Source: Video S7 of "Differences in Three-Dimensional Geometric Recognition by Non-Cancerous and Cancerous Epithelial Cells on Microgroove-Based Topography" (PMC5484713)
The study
The authors seed non-cancerous and cancerous human cell lines on fibronectin-coated PDMS moulded into grooves 100 µm wide and 40 µm high, film them, and measure speed and persistence (distance run before a turn of more than 90 degrees) on flat surfaces and along the groove walls.

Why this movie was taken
It belongs to a comparison of variants of the breast epithelial line MCF-10A with different degrees of malignancy. These are MCF-10A RAS cells, transformed with the HrasV12 oncogene and described as tumorigenic; wild-type and APC-knockout cells were filmed separately. Single panel, transmitted light, no fluorescent marker, 10x objective, one image every 5 min. The listed length is 161 frames (805 min), but this file has 156, so the exact time span is unsure. No clock, scale bar or labels; the groove wall is presumably the straight horizontal band, and which side is the groove floor is not marked.

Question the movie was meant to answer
How do RAS-transformed cells move and what shapes do they take at the groove wall and away from it?

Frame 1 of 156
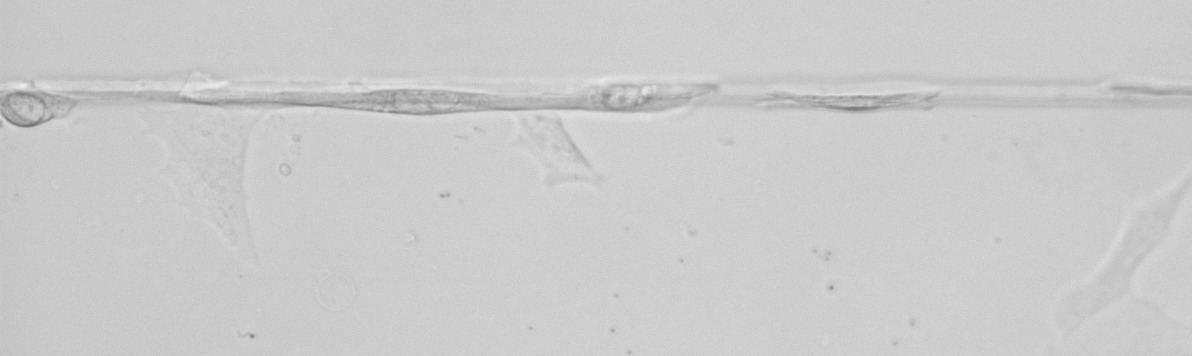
These are single breast epithelial cells carrying HrasV12, crawling on fibronectin-coated PDMS beside a groove wall that offers them an edge to follow. A crawling cell grips fibronectin through integrins, pushes its front out by Rac- and Arp2/3-driven actin assembly, and pulls up its rear by actomyosin contraction. HrasV12 stays GTP-bound and activates ERK and PI3K signalling in MCF-10A (PMC7614879), which is thought to weaken junctions and promote scattering and motility. The experiment asks whether the wall channels that motility into long, straight runs and how far these cells keep to it.

The cells already differ by location. Along the wall, several are drawn into narrow spindles with tapered ends, as expected if adhesions and stress fibres line up with the edge and sideways protrusion is restricted. One cell at the wall is compact and rounded, perhaps weakly attached or near division. Off the wall, a broad, very thin triangular cell spreads from the wall's edge and tapers to a point, its faintness reflecting how flat it is. A smaller cell also reaches out from the wall, and an elongated cell lies obliquely to it, so elongation is not exclusive to the wall. A faint concave margin runs from the oblique cell's side, probably the edge of a very flat neighbour that touches it. Direction and speed cannot be read from one frame.

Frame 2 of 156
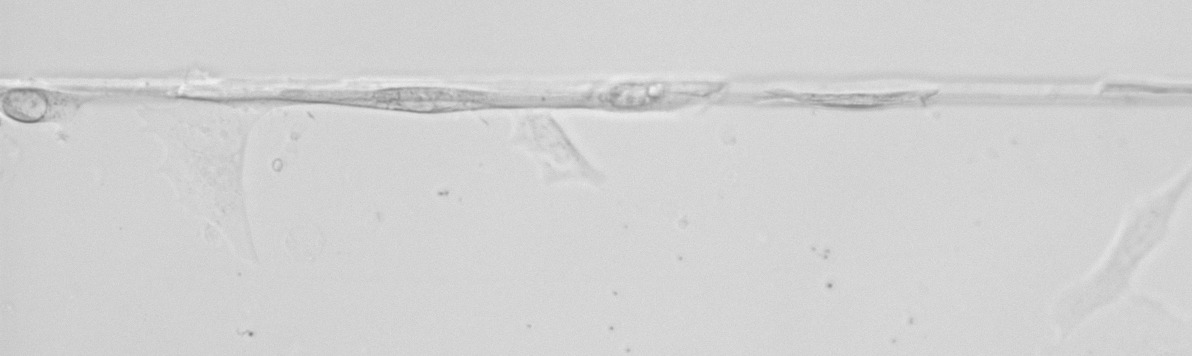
Over about five minutes the cells mostly hold their positions, and only their edges change. This fits crawling in which protrusions remodel within minutes while the cell body is carried forward more slowly.

The compact cell at the wall changes most. Its body barely shifts, but the granular process it extends along the wall becomes fainter and loses its sharp outline, as though this cytoplasm is flattening onto the substrate. Probably actin-driven spreading and new fibronectin adhesions are thinning it, though a slight focus change could also soften the outline. Inside, a smooth oval with a dark spot looks like an intact nucleus with a nucleolus, which weakens my earlier suggestion that this cell is near division.

The wall spindles keep their length and alignment, and the broad triangular cell and the oblique cell keep their shapes. One interval is too short to assign speed or persistence, or to tell front from rear.

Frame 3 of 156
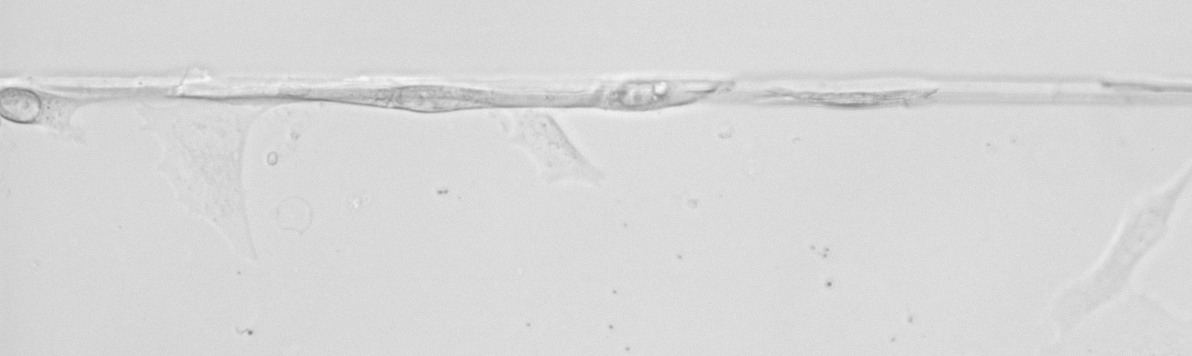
The compact cell at the wall is spreading a lamella off the edge onto the open substrate, so contact with the wall does not confine all of its protrusion. The granular cytoplasm beside its nucleus, which was thinning earlier, now has a smooth concave margin slung between a strand along the wall and a low tip away from it. That shape suggests actomyosin tension pulling the membrane taut between two adhesion sites, and it supports spreading over a simple focus change. The nucleus shifts slightly the other way, so the lamella need not be the cell's front. It could be a broad, still-anchored rear.

The vesicle-containing wall cell advances its tapered tip slightly along the wall, away from the compact cell, and its body follows a little. The broad triangular cell shows a clearer scalloped margin, perhaps from local ruffling, although sharper focus may contribute. The other wall spindle and the oblique cell change little, and persistence remains unmeasurable.

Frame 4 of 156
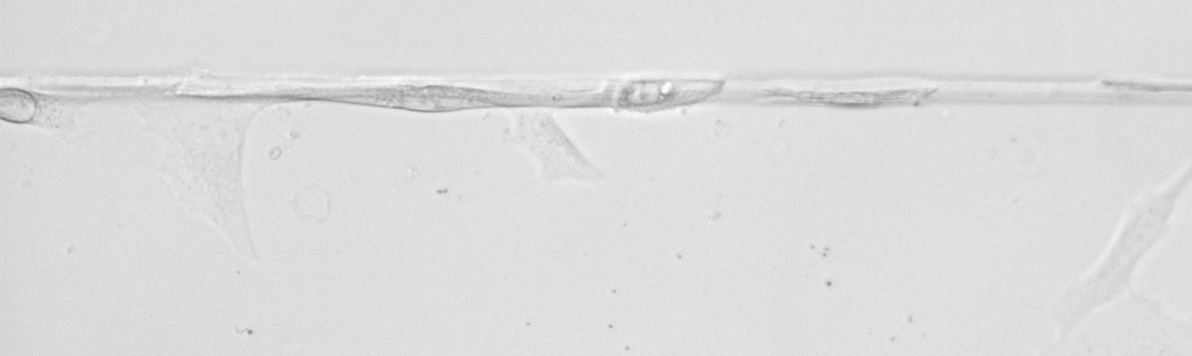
The wall cells keep remodelling along the edge without yet making a sustained run. The vesicle-containing cell broadens at its outer end, and its thin tip draws back slightly into a blunter front while its body stays put. The small advance in the previous note was therefore brief, probably one cycle of protrusion and retraction before new adhesions held.

In the long spindle, the thick region around the presumed nucleus changes contour. Its hump on the wall side shifts slightly toward the vesicle-containing cell, while the open-side margin stays smooth. Actomyosin forces may be moving or rotating the nucleus inside an anchored cell, as its overall position barely changes.

The compact cell's lamella keeps spreading. Its faint edge fills in the concave gap between the wall strand and the low tip and reaches slightly further along the wall, while its cytoplasm gets thinner, as expected when actin pushes the membrane out between two anchored points. The nucleus slips a little the other way, so protrusion and body movement are uncoupled for now, and whether the lamella is the front is still open. The small cell reaching off the wall keeps its outline, and the broad triangular and oblique cells change little.

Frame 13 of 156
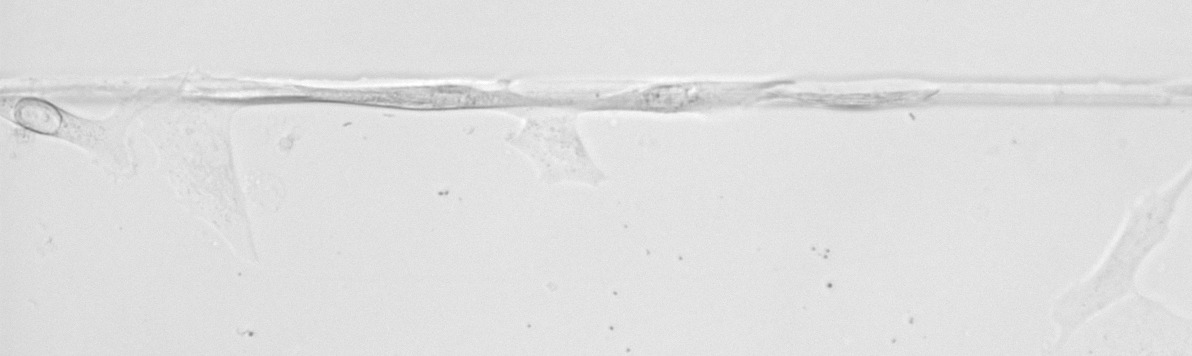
Over about 45 minutes, the RAS cells start to move, and protrusion leads while the nucleus follows. The compact cell forks its lamella, keeping one arm on the wall and sending another onto the open substrate. The open arm widens, and the nucleus then follows, moving fastest near the end. The taut concave margin between the arms fits actomyosin tension between separate adhesions. This lamella is therefore the front, which settles the question left open earlier. The front now nears the broad triangular cell, but contact is unclear.

On the wall, the vesicle-containing cell stretches into a spindle. Its tip advances well beyond its slower nucleus and reaches the short spindle's near end, with no visible recoil. The long spindle's raised leading edge and nucleus advance the same way, consistent with edge-guided adhesion and actin assembly. The most distant wall cell withdraws its near tip, also in that direction.

The small off-wall cell broadens into several corners without travelling far, while the triangular and oblique cells stay anchored.

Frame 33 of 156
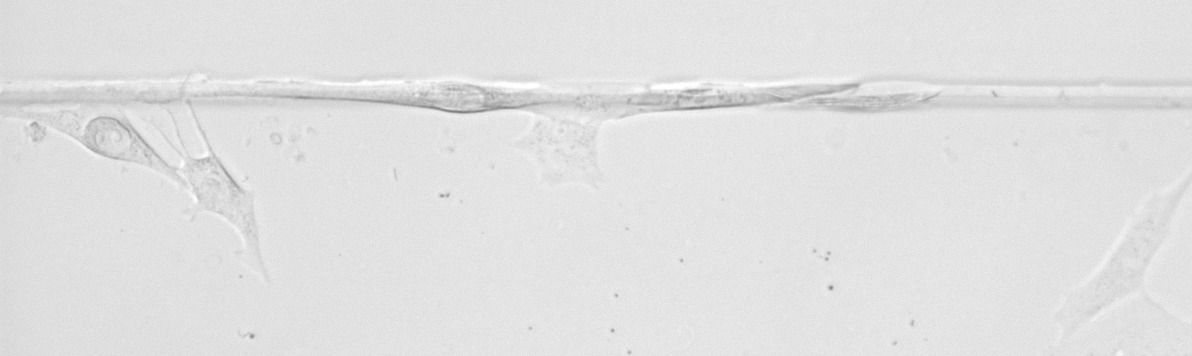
The compact RAS cell moves off the wall over about 100 minutes, although a trailing sheet still reaches back to the edge at the end. It gives up the arm it kept ahead on the wall, gathers its protrusion into one front on the open substrate, and its nucleus follows obliquely away from the edge. That front meets the broad triangular cell in the first half of this period, within about 30 to 50 minutes. Later, and mostly in the last half hour, the triangular cell peels off the wall, leaving thin strands that look like retraction fibres still held by adhesions. Its body contracts and thickens while its outer tip extends slightly, so this tip now acts as the front. The order fits contact-triggered Rho and myosin contraction, but spontaneous rear release could look the same.

On the wall, the vesicle-containing cell's tip stalls at the short spindle, then slides well alongside it, so contact does not stop it. The long spindle withdraws its tapered rear, shortening while its nucleus barely advances. The small off-wall cell keeps remodelling its corners in place, and the oblique cell stays put.

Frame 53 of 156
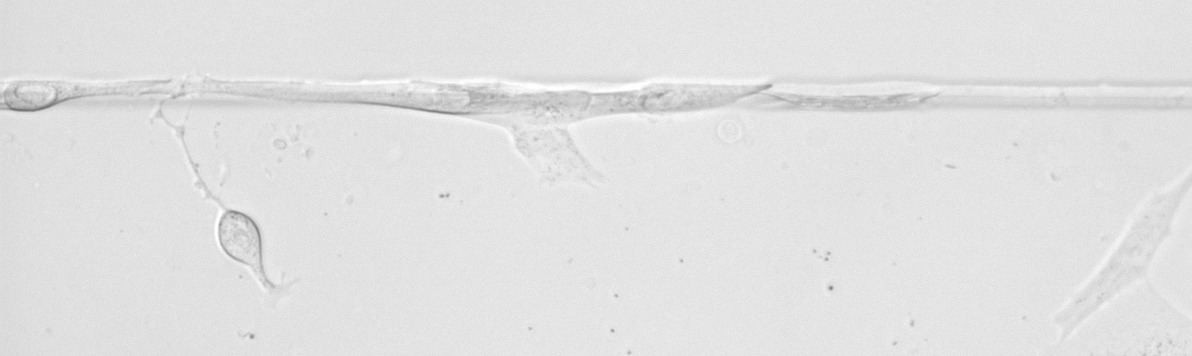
The compact RAS cell reverses at the moment its contact with the triangular cell gives way. After about 10 minutes of unchanged contact, its front is pulled in and puckered within one interval. Only a thread joins the two cells for the next 10 minutes, and its nucleus is back at the wall in about 20 minutes. It then parks there while extending a thin process along the edge. The triangular cell moves the opposite way, so the mutual separation resembles contact inhibition of locomotion, probably through local Rho-driven contraction. One encounter cannot establish that, and failure of a front adhesion under tension would look similar.

The triangular cell's tip hardly advances while its body contracts into a teardrop and moves toward it. Its rear strands zip together into one beaded tether still held near the wall, so rear adhesions release more slowly than the body contracts.

On the wall, the vesicle-containing cell withdraws its tip from alongside the short spindle, and its nucleus drifts back slightly, so that advance did not persist. The long spindle turns too: its nucleus advances for 50 to 60 minutes, then slides back as a lobe ahead of it, probably its own front, draws in. The small off-wall cell narrows late. The short spindle and oblique cell stay put.

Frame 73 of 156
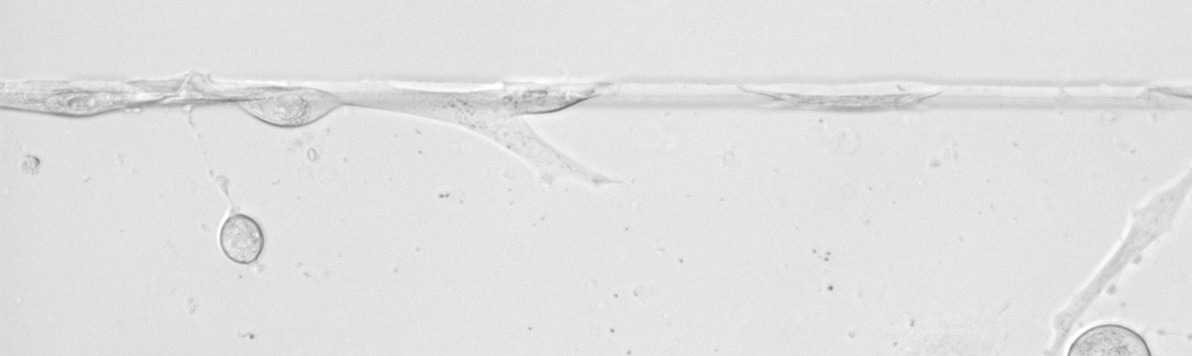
The wall cells stay on the edge but run back along it. The long spindle's nucleus continues toward the compact cell, covering most of the distance in the first 50 minutes, while the cell shortens into a bulging teardrop. Its former rear now leads, so front and rear have swapped. The vesicle-containing cell follows: its tip clears the short spindle, rounds up blunt, then tapers to a trailing point while its nucleus keeps moving. The wall thus keeps their axis but not their direction, and such turns would end a persistent run. The compact cell stops parking and advances to meet the long spindle, so encounters may alter direction, though not uniformly.

The triangular cell loses its outer tip late and rounds up, its tether now a thread. Failed adhesion or mitotic rounding could explain this; no division is visible. The flat neighbour that already touched the oblique cell contracts within about 10 minutes, its remaining arm to that cell thins to a thread and parts, and it stays round and large, perhaps for mitosis, as the oblique cell narrows. The small off-wall cell is stretched, its wall end drawn along the edge while its far corners hold; the short spindle stays put.

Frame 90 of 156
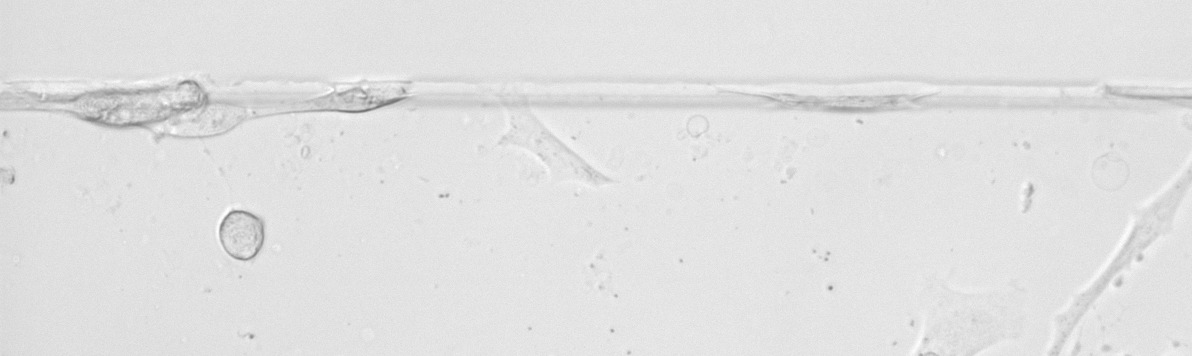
The wall becomes crowded as RAS cells keep running back along it, and contact slows them unevenly. The long spindle's bulging rear slides in for about half an hour, stalls for about 25 minutes, then balls up and is pulled in over the last half hour beside the compact cell, as expected when actomyosin contraction continues until old adhesions let go. The vesicle-containing cell makes its longest run so far, fastest in mid-interval, trailing a blunt rear. It slows late as its thin front appears to slip alongside the long spindle, so contact does not simply repel it.

As the wall cells leave, the small off-wall cell is stretched toward them by a broad strap, which lets go within one interval about an hour in. Its near end recoils into a rounded lobe and respreads within 5 to 10 minutes while the far corner holds, so the strap was under tension. The most distant wall cell re-extends its tip along the edge.

The triangular cell remains round for about 85 minutes, its tether breaking into faint beads. That favours adhesion failure over mitosis. The oblique cell's rounded neighbour leaves view, its fate unknown, while a broad, flat cell spreads in on the open substrate. The short spindle and oblique cell stay put.

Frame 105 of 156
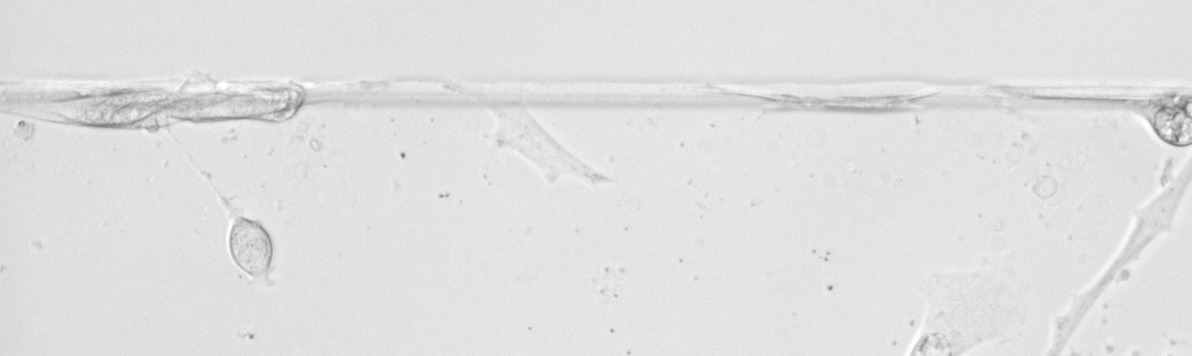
The most distant wall cell turns its edge-guided protrusion into a body run: its tip creeps along the wall for about an hour, then in the last 10 minutes or so a thick, vacuole-rich body enters view behind it. The taut concave margin joining body to process suggests actomyosin pulling the bulky rear toward a front already anchored. The vacuoles may reflect macropinocytosis, which Ras promotes in other cells, but stress could also produce them.

The vesicle-containing cell keeps sliding into the crowd. Its rear thins to a trailing strand, then snaps in blunt late, leaving it overlapping the compact cell and long spindle. Contact therefore slows these cells without scattering them.

The triangular cell becomes lemon-shaped, with a short tip away from the wall and a clearer process along its old tether. It is probably re-adhering, so its rounding was reversible and did not end in division.

The small off-wall cell appears to send a thin arm along the wall. The short spindle and oblique cell stay put.

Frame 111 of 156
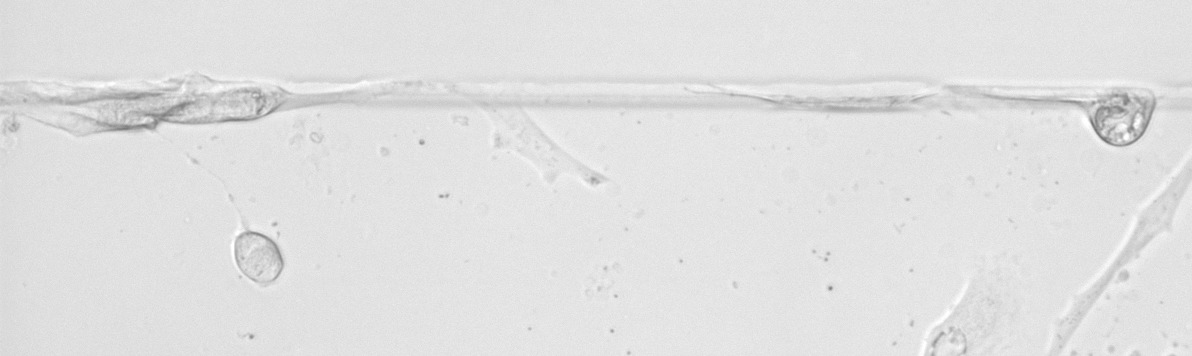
The vacuole-rich wall cell now makes a steady run, its front and body advancing together along the edge. The body moves nearly one body width in 30 minutes and the process stays nearly the same length, so protrusion and rear contraction appear balanced. Its exposed rear is smooth and blunt with no trailing strand, suggesting that adhesions there release readily. Its tip reaches the short spindle's end, but the run has not visibly stalled. The vacuoles persist and do not prevent migration.

In the crowd, the vesicle-containing cell's blunt rear becomes tapered within about 10 minutes, and a smooth process lengthens from it along the wall toward the small off-wall cell. Because it grows outward from the crowd, it is probably a protrusion of this cell or of one hidden behind it, not the off-wall cell's arm.

The triangular cell loses its short outer tip and rounds, and its tether fades nearest the wall, so my re-adhesion reading looks premature. The broad, flat cell narrows as its thicker body enters view behind the lamella. The oblique cell stays put.

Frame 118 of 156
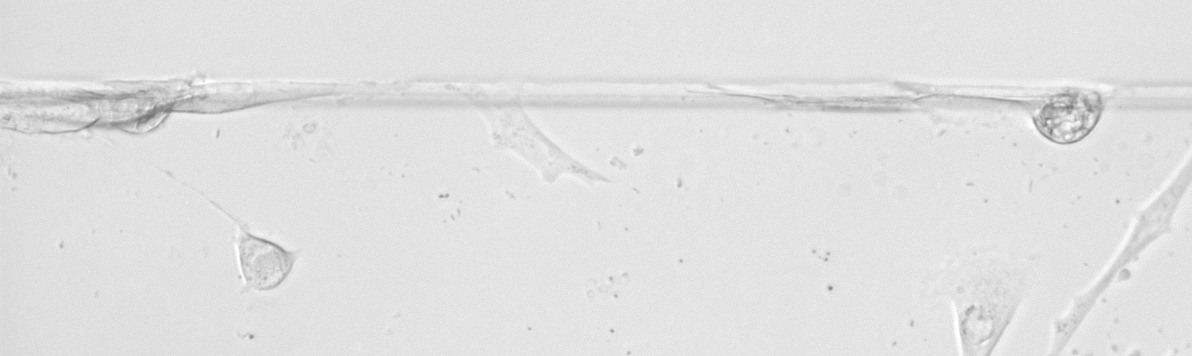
The RAS cells at the wall slide past one another, so a crowded edge still lets them run in opposite directions. In the crowd, the vesicle-containing cell's rear rounds and pulls in, fastest after the first 20 minutes. This exposes a smooth spindle, with a probable nucleus, tapering the other way along the wall. Its thin process therefore more likely belongs to the compact cell or long spindle, slipping outward.

The vacuole-rich cell holds its run for nearly another body width, its tip sliding alongside the short spindle without recoil. Its rear corner sharpens against the wall, then rounds up, as if a last adhesion was stretched and released.

On the open substrate, the broad cell fans its lamella toward the wall and its nucleus follows: without an edge, its protrusion stays wide. The triangular cell gains corners and its tether becomes clearer, probably renewed adhesion, though earlier attempts failed. The oblique cell stays put.

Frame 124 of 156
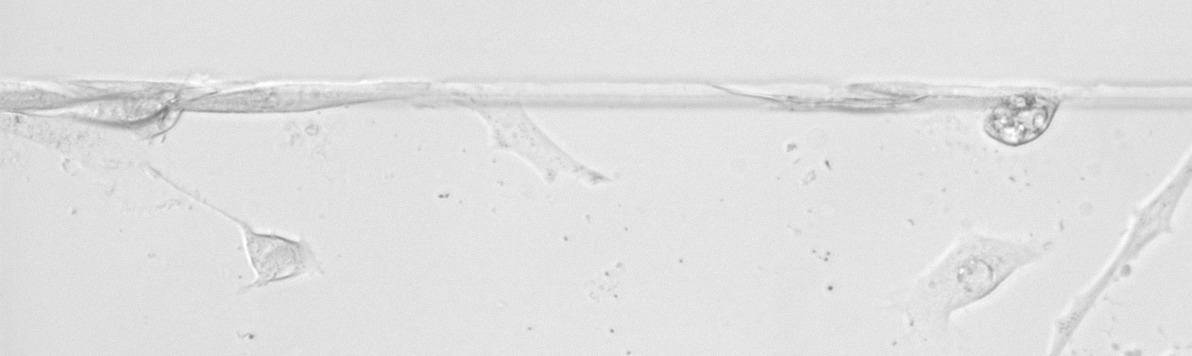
The broad cell on the open substrate loses its rear anchor and changes axis. Its long tail holds for about 10 minutes, then lets go within one interval, and its nucleus jumps toward the wall while the front edge barely advances. This suggests the body was under actomyosin tension and sprang forward when rear adhesions failed. The cell is briefly oval, then within 15 minutes draws out opposite tips, one toward the oblique cell, roughly across its former direction. Without an edge, a new axis apparently forms easily.

At the wall, the vacuole-rich cell keeps its direction, front and body advancing equally alongside the short spindle while its rear corner is pulled taut. In the crowd, the newly exposed spindle slides out along the edge until its tip reaches the small off-wall cell's near end.

A very thin lamella also appears beside the crowd and spreads off the wall to the triangular cell's tether; its owner is unclear. The tether sharpens and straightens, and that cell keeps its corners, supporting renewed adhesion.

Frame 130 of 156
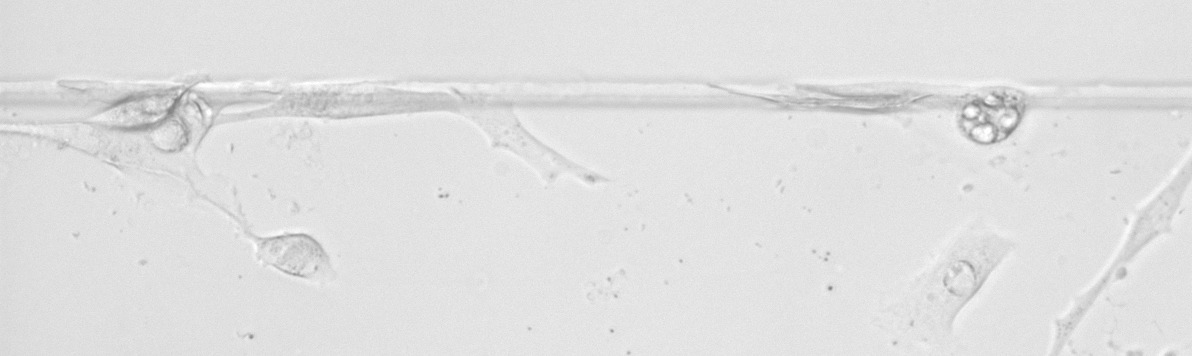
Anchored ends let go in several RAS cells here, with different results. The vacuole-rich cell keeps its direction along the wall, its tip running further past the short spindle, but its body slows to just over half its earlier pace, mostly in the last 15 minutes. Its rear corner stays taut for about 25 minutes and then rounds off within one interval, as expected when a last adhesion fails under actomyosin tension, yet the body does not spring forward. Its vacuoles look fewer and larger, perhaps by fusion, though focus could contribute.

In the crowd, one cell's long taper along the wall withdraws over the last 10 minutes as a rounded lobe bulges from the opposite end, probably contraction displacing cytoplasm. The outgoing spindle's thick body advances and its tip now overlaps the off-wall cell's near end, with no recoil.

The unidentified lamella spreads into a broad sheet joined to the triangular cell's tether. That cell loses its corners, becomes a spindle-like oval and shifts away from the wall, so its corners were not lasting adhesions. The broad cell's tip toward the oblique cell retracts abruptly and its nucleus drifts away from it, so that tip ended up as a rear.

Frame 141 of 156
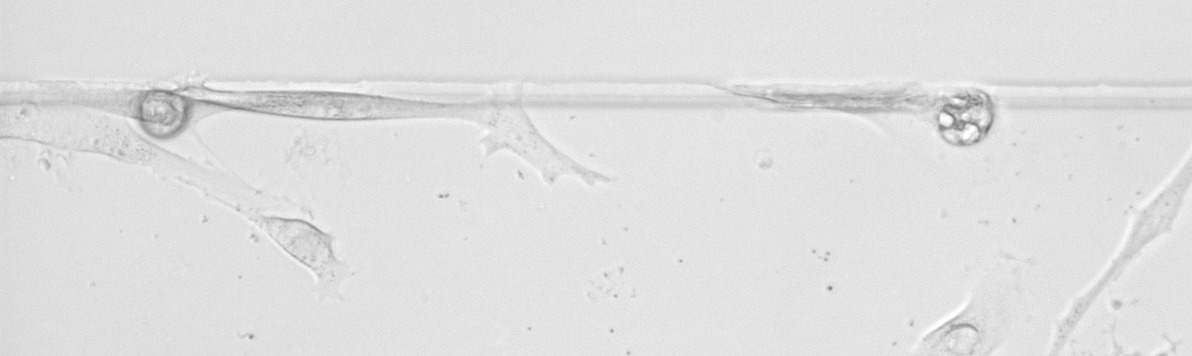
The crowd at the wall breaks up as one RAS cell balls up and another is drawn out along the edge. The contracting cell becomes a sphere within about 10 minutes and stays round for the next 45; detachment or mitotic rounding could explain this, and no division is visible. The rounded lobe beside it slides into the outgoing spindle, appears as a bulge around a probable nucleus, then slims into a taut spindle by mid-interval. That lobe was therefore probably the spindle's trailing body, not cytoplasm displaced from the contracting cell as I suggested.

The broad sheet narrows into a strap along the triangular cell's tether while its granular cytoplasm draws back, as though tension now spans both. The triangular cell extends its ruffled outer tip, so adhesion is resuming.

The vacuole-rich cell rounds and slows to about half a body width in 55 minutes. The broad cell abruptly pulls in its wall-facing edge and retreats from the wall, its taut concave margin marking a contractile rear, so its earlier approach was not persistent. In the last 15 to 20 minutes it sends a thin, ruffled lamella back toward the wall from its side nearest the oblique cell, so it is already changing axis again. The oblique cell stays put.

